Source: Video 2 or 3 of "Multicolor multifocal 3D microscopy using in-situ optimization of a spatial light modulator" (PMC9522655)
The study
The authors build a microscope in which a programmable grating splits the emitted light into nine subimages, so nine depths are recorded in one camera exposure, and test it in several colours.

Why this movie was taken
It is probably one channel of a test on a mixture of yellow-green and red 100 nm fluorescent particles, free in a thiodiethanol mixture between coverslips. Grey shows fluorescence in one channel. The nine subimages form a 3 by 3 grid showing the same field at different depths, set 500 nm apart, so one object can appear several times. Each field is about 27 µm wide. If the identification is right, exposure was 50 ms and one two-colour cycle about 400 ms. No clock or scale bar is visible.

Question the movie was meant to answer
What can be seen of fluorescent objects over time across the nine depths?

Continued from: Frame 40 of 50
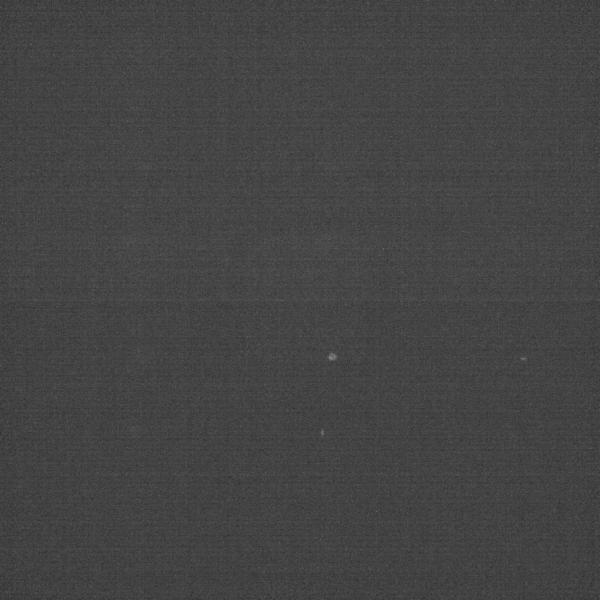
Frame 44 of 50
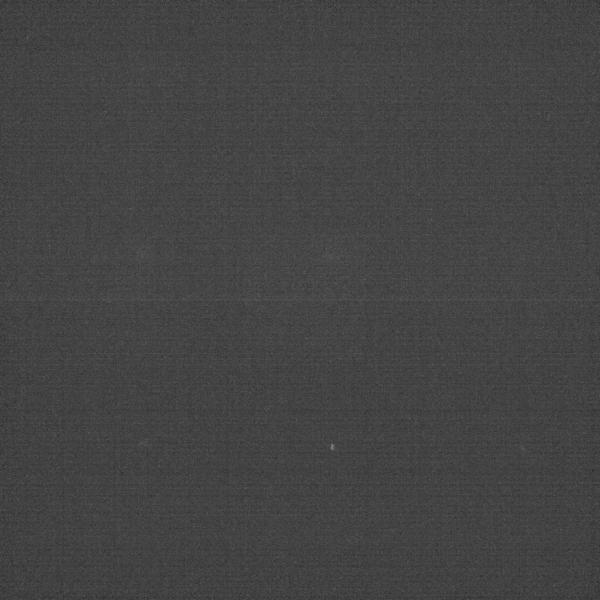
The shared flow or stage drift is probably carrying the fourth particle out of the imaged field, ending its long track. Its central spot turns into a flat-bottomed arc at frame 41, shrinks to a thin sliver at frame 42 and is gone by frame 43, while its middle-right copy vanishes one frame earlier. The upper part survives longest as the bead moves toward that edge, so the field boundary clips its image, as it did for the first particle. Depth change or bleaching alone would not cut the spot along a straight line.

The fifth bead, brightest in the bottom-centre plane, continues about 3.8 µm on a similar heading in fairly even steps of roughly 0.9 to 1.1 µm. It dims at frame 42, then recovers as its faint bottom-left, bottom-right, central and middle-left copies wax and wane. Small random depth steps fit this better than bleaching, though the faint copies lie near the noise. With one bead left, shared transport again cannot be tested.

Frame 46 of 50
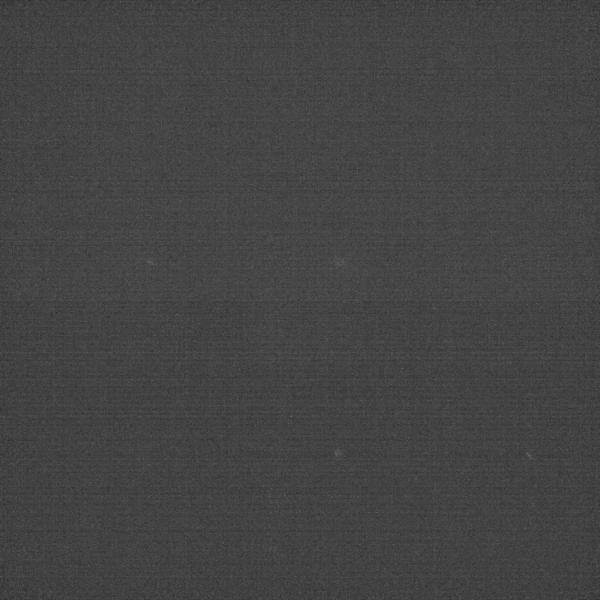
The remaining bead has probably stepped in depth while flow or stage drift keeps carrying it sideways. Its light passes between planes: at frame 45 the faint bottom-left copy is lost and the bottom-right becomes slightly clearer. By frame 46 the bottom-centre spot is dimmer and broader, the middle-left has sharpened into a faint compact spot, and the central haze has contracted to a small disc.

The fixed-bead focus series of the same study gives the order middle-left, bottom-right, bottom-centre, bottom-left, so the bead has moved back by about one plane, perhaps 0.5 µm. Diffusion could do that in under a second, and the gains in other planes argue against bleaching as the main cause of the dimming. Axial flow or focus drift cannot be excluded without a second bead.

Sideways, it moves about 0.6 µm and then 1.1 µm along its earlier heading.

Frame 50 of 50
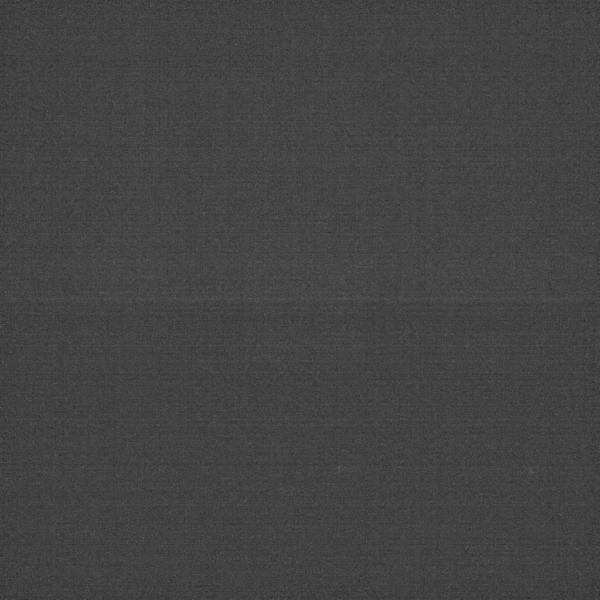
The last bead is still carried along roughly its earlier heading by flow or stage drift, and it probably reverses its depth step as its signal weakens. It covers about 3.1 µm in uneven steps: roughly 0.9 and 1.2 µm, then only about 0.3 µm, then about 0.8 µm. Random kicks on a steady flow could produce this, but no second bead is visible to test shared transport.

The central disc fades at frame 47. The middle-left spot persists weakly, then is nearly lost by frame 50, as a faint but compact bottom-centre spot and a bottom-right copy remain. In the plane order, the bead has moved back away from the middle-left plane, as diffusion allows. However, no copy gains enough light to offset the losses, so bleaching is more plausible than at frame 46, though changes this close to the noise cannot settle it. The bead is still far from the field edges, so clipping is not the cause.

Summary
The system is almost certainly not living: sparse 100 nm fluorescent beads in a viscous medium. Solvent collisions move each bead at random, while fluid flow or stage drift carries them together. The tracks match the study's own 3D tracking movie, whose clock advances 0.4 s per frame, so the 50 frames span about 20 s. Over this time different beads keep broadly one heading, on average at about 1.9 µm/s. The unevenness of their steps is not shared between beads seen together, so it looks like each bead's own diffusion on a steady drift. That sideways scatter suggests roughly 0.1 to 0.2 µm²/s, which for a 100 nm sphere means a medium some tens of times thicker than water.

Depth changes are also individual. The fourth bead wanders between planes, then moves about two and a half planes from frames 28 to 36 (about 3 s) and partly reverses at frames 37 to 38. I raised settling earlier, but so small a bead should sink or rise far too slowly.

Five beads pass through. The first (frames 15 to 18), second (5 to 7) and fourth (41 to 43) leave across the same clipping field edge, and the third was about to reach it when lost. The third and fifth enter from the sides the drift comes from.

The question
The movie answers the question partly. Single emitters can be followed sideways and in depth through matching copies in several planes, whose order agrees with the study's fixed-bead focus series. The clearest example is the fourth bead, whose light passes from the top row at frame 28 to the middle-right and central planes by frame 36. Its central image contracts from ring to spot as focus approaches. Frames 9 to 21 show several beads sharing a heading while changing depth differently.

The movie does not establish calibrated depth: the study's tracking movie spreads these beads over about 1 µm per plane, more than the stated 500 nm spacing. The diffusion estimate is rough, from a few short tracks. Bleaching remains unresolved, especially in the weak signal at frames 46 to 50. One channel cannot test colour separation.

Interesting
1. Later beads follow nearly the same heading as earlier ones, at depths six planes apart, and beads in the companion colour channel drift the same way. This could be mistaken for directed transport of vesicles or bacteria. I am confident the motion is shared, but unsure of its source. Recording beads stuck to the coverslip beside free ones would separate the two: only stage drift moves both.

2. The fourth bead's reversible depth excursions probably reflect diffusion, so such beads could report local viscosity, inside cells as well as in a medium. Confidence is moderate, because focus fluctuation and axial flow remain possible. Tracking many beads, subtracting shared motion and repeating at known viscosities would test whether spread scales as expected.

3. Bead images imitate biology: defocus rings resemble vesicles, and probable dispersion stretches spots like rod-shaped bacteria. Edge loss can also mimic bleaching or a step in depth. I am confident about the resemblance and edge clipping, and fixed beads show the same rings and streaks; narrower emission filters would test dispersion as the cause of the streaks, and a larger field would test the losses.

